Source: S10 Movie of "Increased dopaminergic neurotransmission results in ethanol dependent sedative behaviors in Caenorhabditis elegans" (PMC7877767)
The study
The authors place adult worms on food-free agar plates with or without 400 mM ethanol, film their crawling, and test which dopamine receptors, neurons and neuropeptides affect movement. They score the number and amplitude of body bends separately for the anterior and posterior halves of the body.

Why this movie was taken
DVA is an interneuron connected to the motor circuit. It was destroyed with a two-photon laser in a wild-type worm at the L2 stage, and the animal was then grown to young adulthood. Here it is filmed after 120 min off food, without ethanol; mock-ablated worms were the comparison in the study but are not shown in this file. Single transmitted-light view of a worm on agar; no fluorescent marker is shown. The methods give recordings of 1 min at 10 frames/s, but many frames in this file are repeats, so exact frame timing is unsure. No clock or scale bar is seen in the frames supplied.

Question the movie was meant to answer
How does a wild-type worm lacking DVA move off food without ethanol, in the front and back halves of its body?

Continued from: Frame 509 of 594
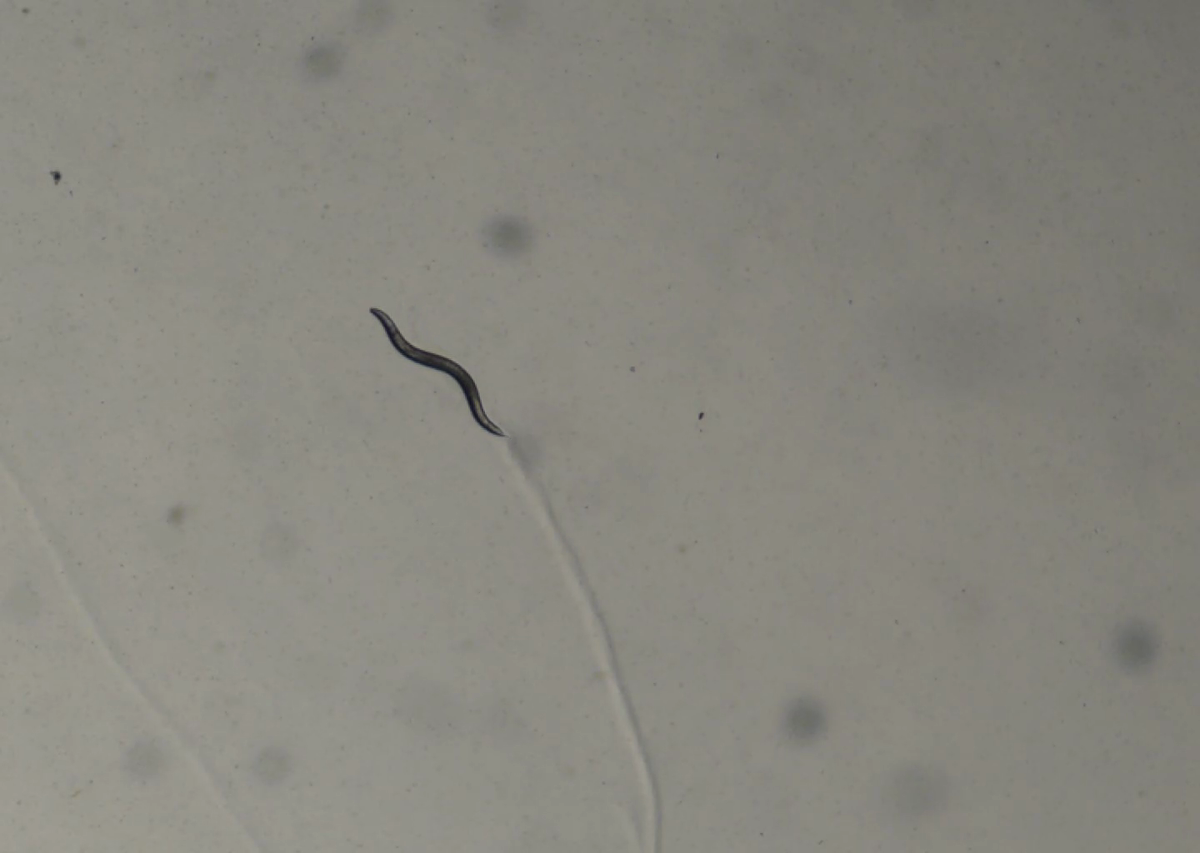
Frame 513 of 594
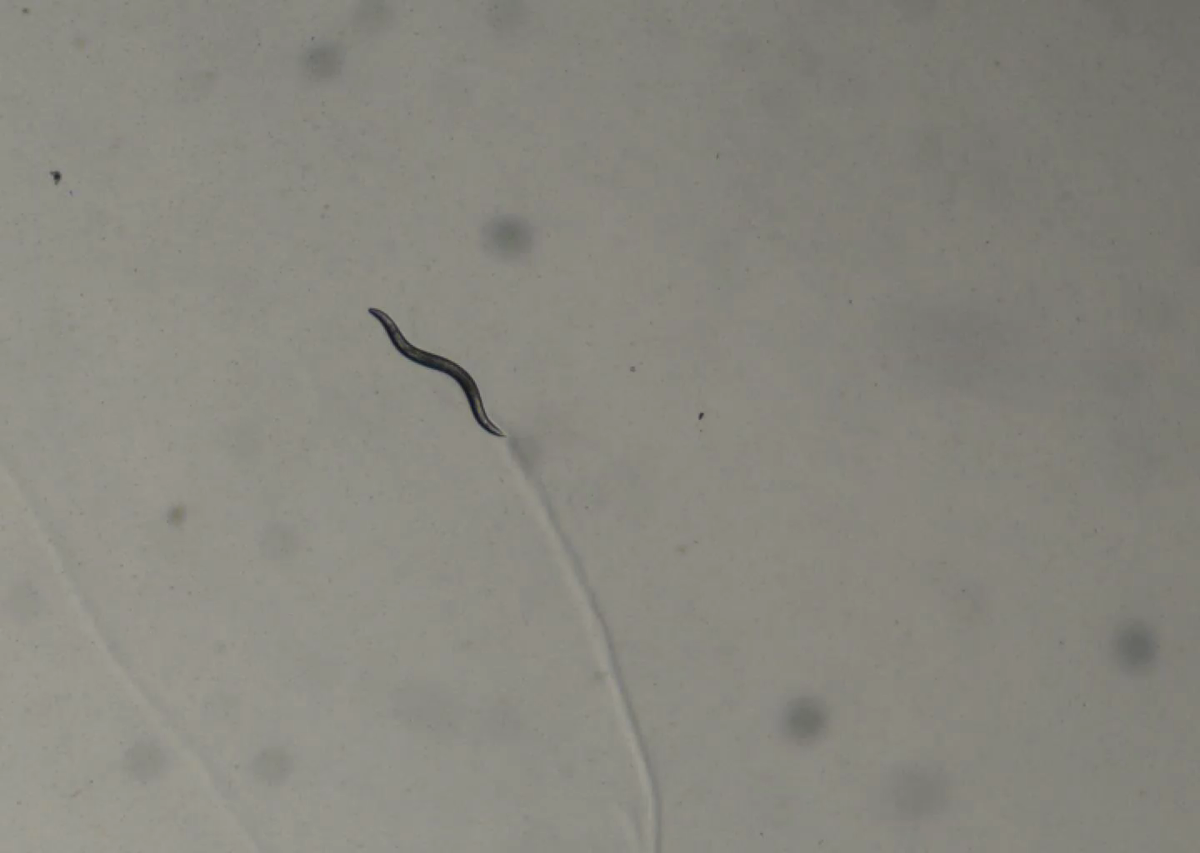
The worm carries its head reversal a little further while the older bends keep creeping tailward, so the half-cycle that began by frame 509 continues without a change of rhythm. The head tip stays almost in place as the new curve deepens slightly in the head, probably because head muscle on the new side is still being recruited behind the tip. It is too early to say whether this becomes a full crawling bend or fades like the weak swing near frame 427.

The anterior bend and the opposite bend behind it shift back by only a few percent of body length at most, with little change in depth. Front and back halves thus remain in step without DVA, and the midbody's loss of depth at frame 509 neither recovers nor clearly worsens. The tail tip does not measurably advance, but this step is too small to judge thrust or slip.

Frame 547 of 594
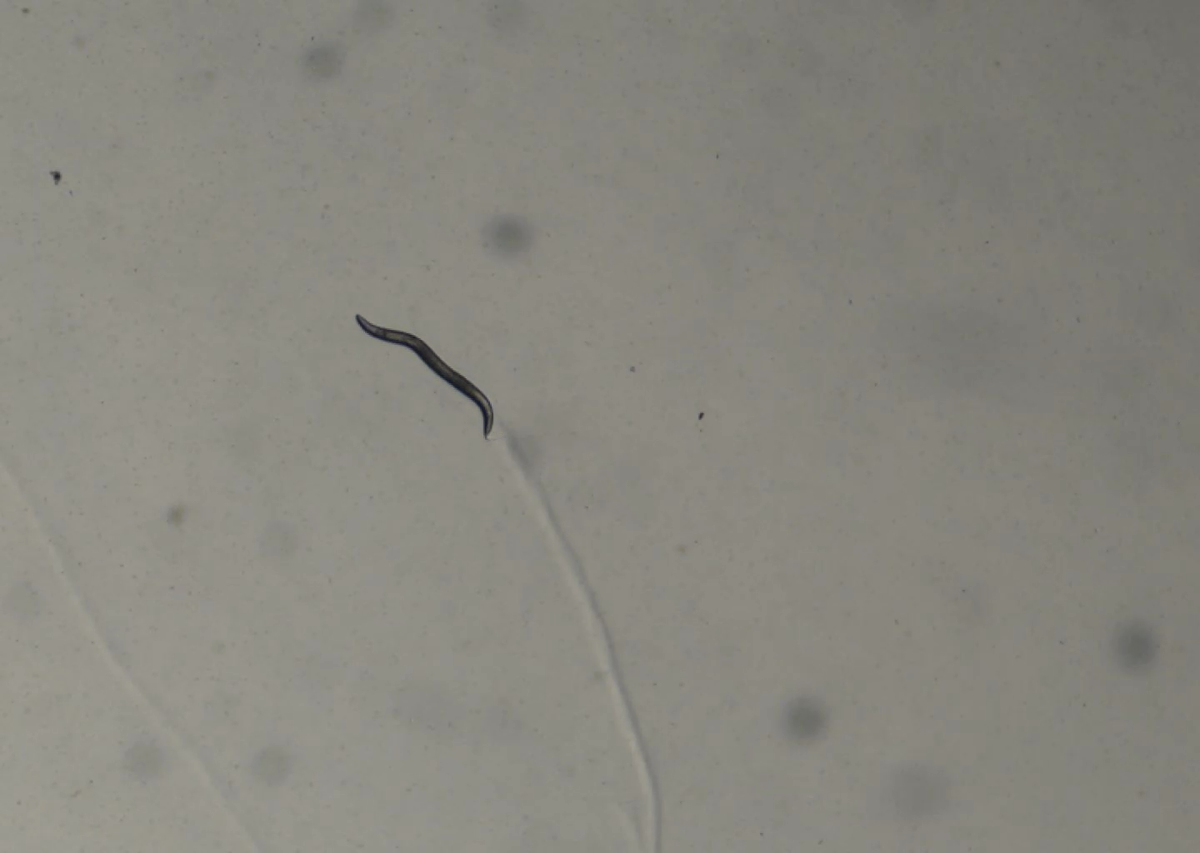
The worm turns the tentative head swing of frame 513 into a full crawling bend, but the bend ahead of it fades as it reaches the midbody. The head keeps turning to the same side and hooks by about frame 530. It then straightens as the bend settles into the neck, and by 547 the tip curves the opposite way. Head motor neurons have probably recruited neck muscle before switching sides.

The older anterior bend loses depth until the midbody is nearly straight, much as at frames 195–208. The posterior bend, shallow earlier, enters the tail and tightens, while the old tail bend runs off the tip. Without DVA, waves still reach the tail, but midbody depth remains uneven. Weak local motor drive or stretch feedback could explain this, as could a broad, weak starting bend or the stiffer midbody.

The tail tip gains only about a twentieth of a body length as that posterior bend slides back about a fifth, so slip persists.

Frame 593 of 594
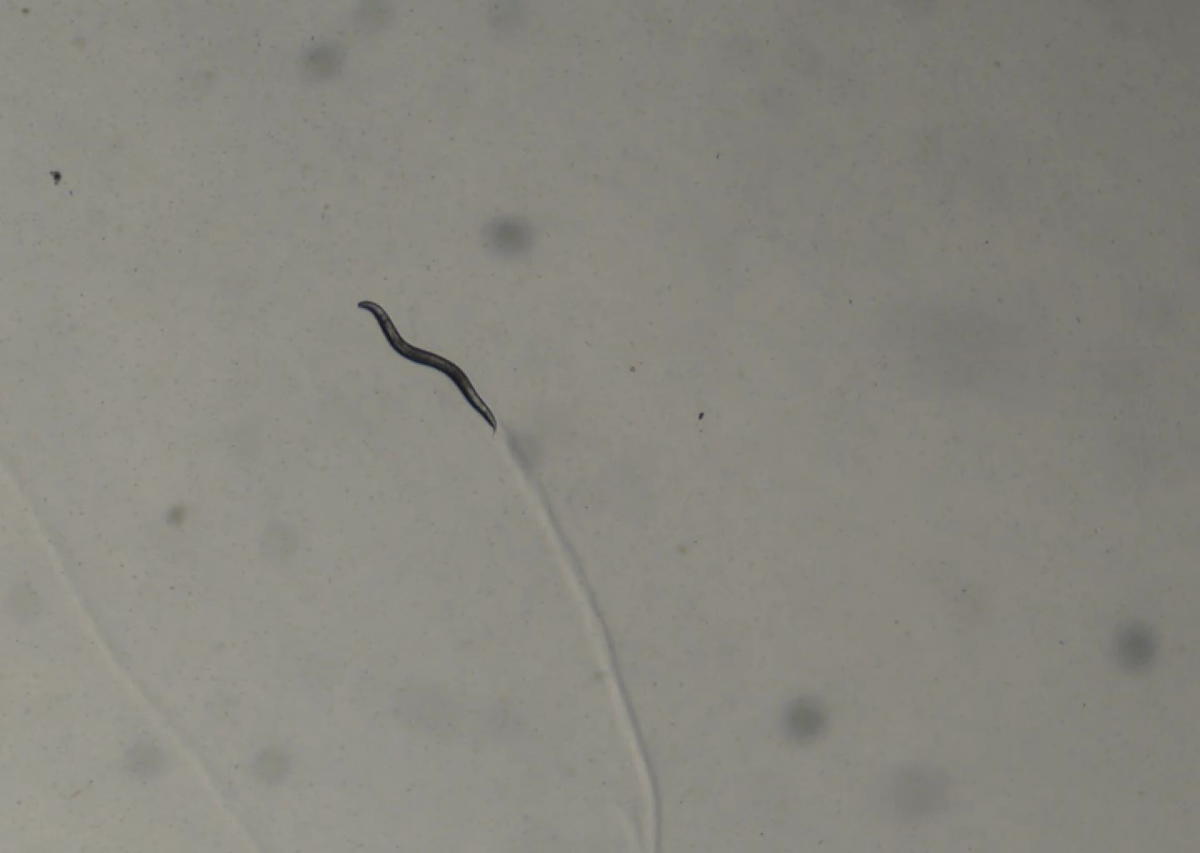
The worm completes another half-cycle in which the midbody regains a clear bend, so the flattening at frame 547 was temporary. The head tip turns further to its new side by frame 555, eases briefly at 562, then deepens by 570 as the bend builds in the neck. By 585 the tip is reversing, and by 593 it hooks the opposite way. Head motor neurons probably recruited neck muscle despite that brief easing, then switched sides.

The earlier neck bend travels into the midbody with its depth largely kept, while the old tail bend runs off the tip, leaving the tail nearly straight. The tail tip shifts less than a tenth of a body length, almost wholly sideways, as the bend slides back about a quarter, so slip persists.

Across the movie, apart from one brief reversal, the worm without DVA keeps sending ordered waves into its back half, with uneven depth and poor progress. Whether DVA loss alters bend number or depth still requires the mock-ablated comparison.

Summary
C. elegans* crawls when head motor neurons alternate between dorsal and ventral muscle, and motor neurons along the body relay each bend tailward, partly by stretch feedback. In other work, DVA senses stretch and boosts motor output through NLP-12, but is not needed to generate the locomotion wave [PMC4281349]. This worm, reported to lack DVA, starts in a shallow S (frame 1). It then repeats head-to-tail waves, with strong head swings near frames 28, 58, 127, 157, 184, 208, 286, 313, 362, 409, 460, 530 and 555–570. Some head swings stay in the head and die out (about 82, 243 and 427). Posterior depth varies: bends are clear at frames 157, 331 and 491, but the midbody is nearly straight at 195–208, 299 and 547. At about 430–442 all bends run headward and the body moves back about 4% of its length, a true but brief reversal; forward waves then restart. Bends slide backward over the agar during forward crawling, so the body advances only about 0.57 of its length. Each image is shown three times, so the file holds 198 images, about 20 s if they were taken at 10 per second.

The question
The movie answers it partly. Without DVA, off food and without ethanol, this worm crawls forward slowly, and both halves bend alternately. The head changes side about 22 times, but the midbody only about 10 and the rear about 13, because weak head swings fade on the way back. DVA loss, if complete, therefore does not abolish bending in either half or backward waves. Worms in three other movies of the study, none of them the right control, gain about 0.3–0.36 body length per midbody cycle against 0.11 here: untreated wild type in ethanol, wild type given dopamine without ethanol, and a PDE mock-ablated worm in ethanol. The last has similar posterior curvature and also flattens at times, so variable depth is not special to this worm. An ethanol-treated *dop-2* worm gains even less (0.05). In other work DVA ablation had no obvious effect on wild-type bend amplitude on food [PMC4148232]. The DVA mock-ablated control, repeated animals and a scale are missing, so no difference here can be assigned to DVA loss.

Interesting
First, orderly bends yield little progress: forward speed is only about 0.16–0.19 of the wave's speed along the body, against 0.6–0.7 in those three worms. Posterior bends as deep as the PDE mock-ablated worm's gave about a third of its progress per cycle, so depth alone is unlikely to explain the slip. The smooth groove fits it. I am sure of slip, not of its cause; agar or body surface may differ. Comparing ablated and mock worms on agar of different stiffness and wetness would separate grip from weak thrust.

Second, some head swings reverse before recruiting the neck, while the rear still bends (frames 243–253). Head and body rhythms may uncouple, or these may be exploratory swings. I am sure of the events, unsure of the mechanism. Calcium imaging of SMD, RMD and anterior B-type motor neurons would test this.

Third, the brief reversal is followed by a strong head curl to one side and a change of body heading of about 10 degrees, more than the slow drift before it. In other work NLP-12 from DVA promotes reorientation by acting on SMD head neurons [PMC8626090], so this worm probably reorients by another route. Confidence is low with one event; counting reversals and turns in many ablated and mock worms would test it.

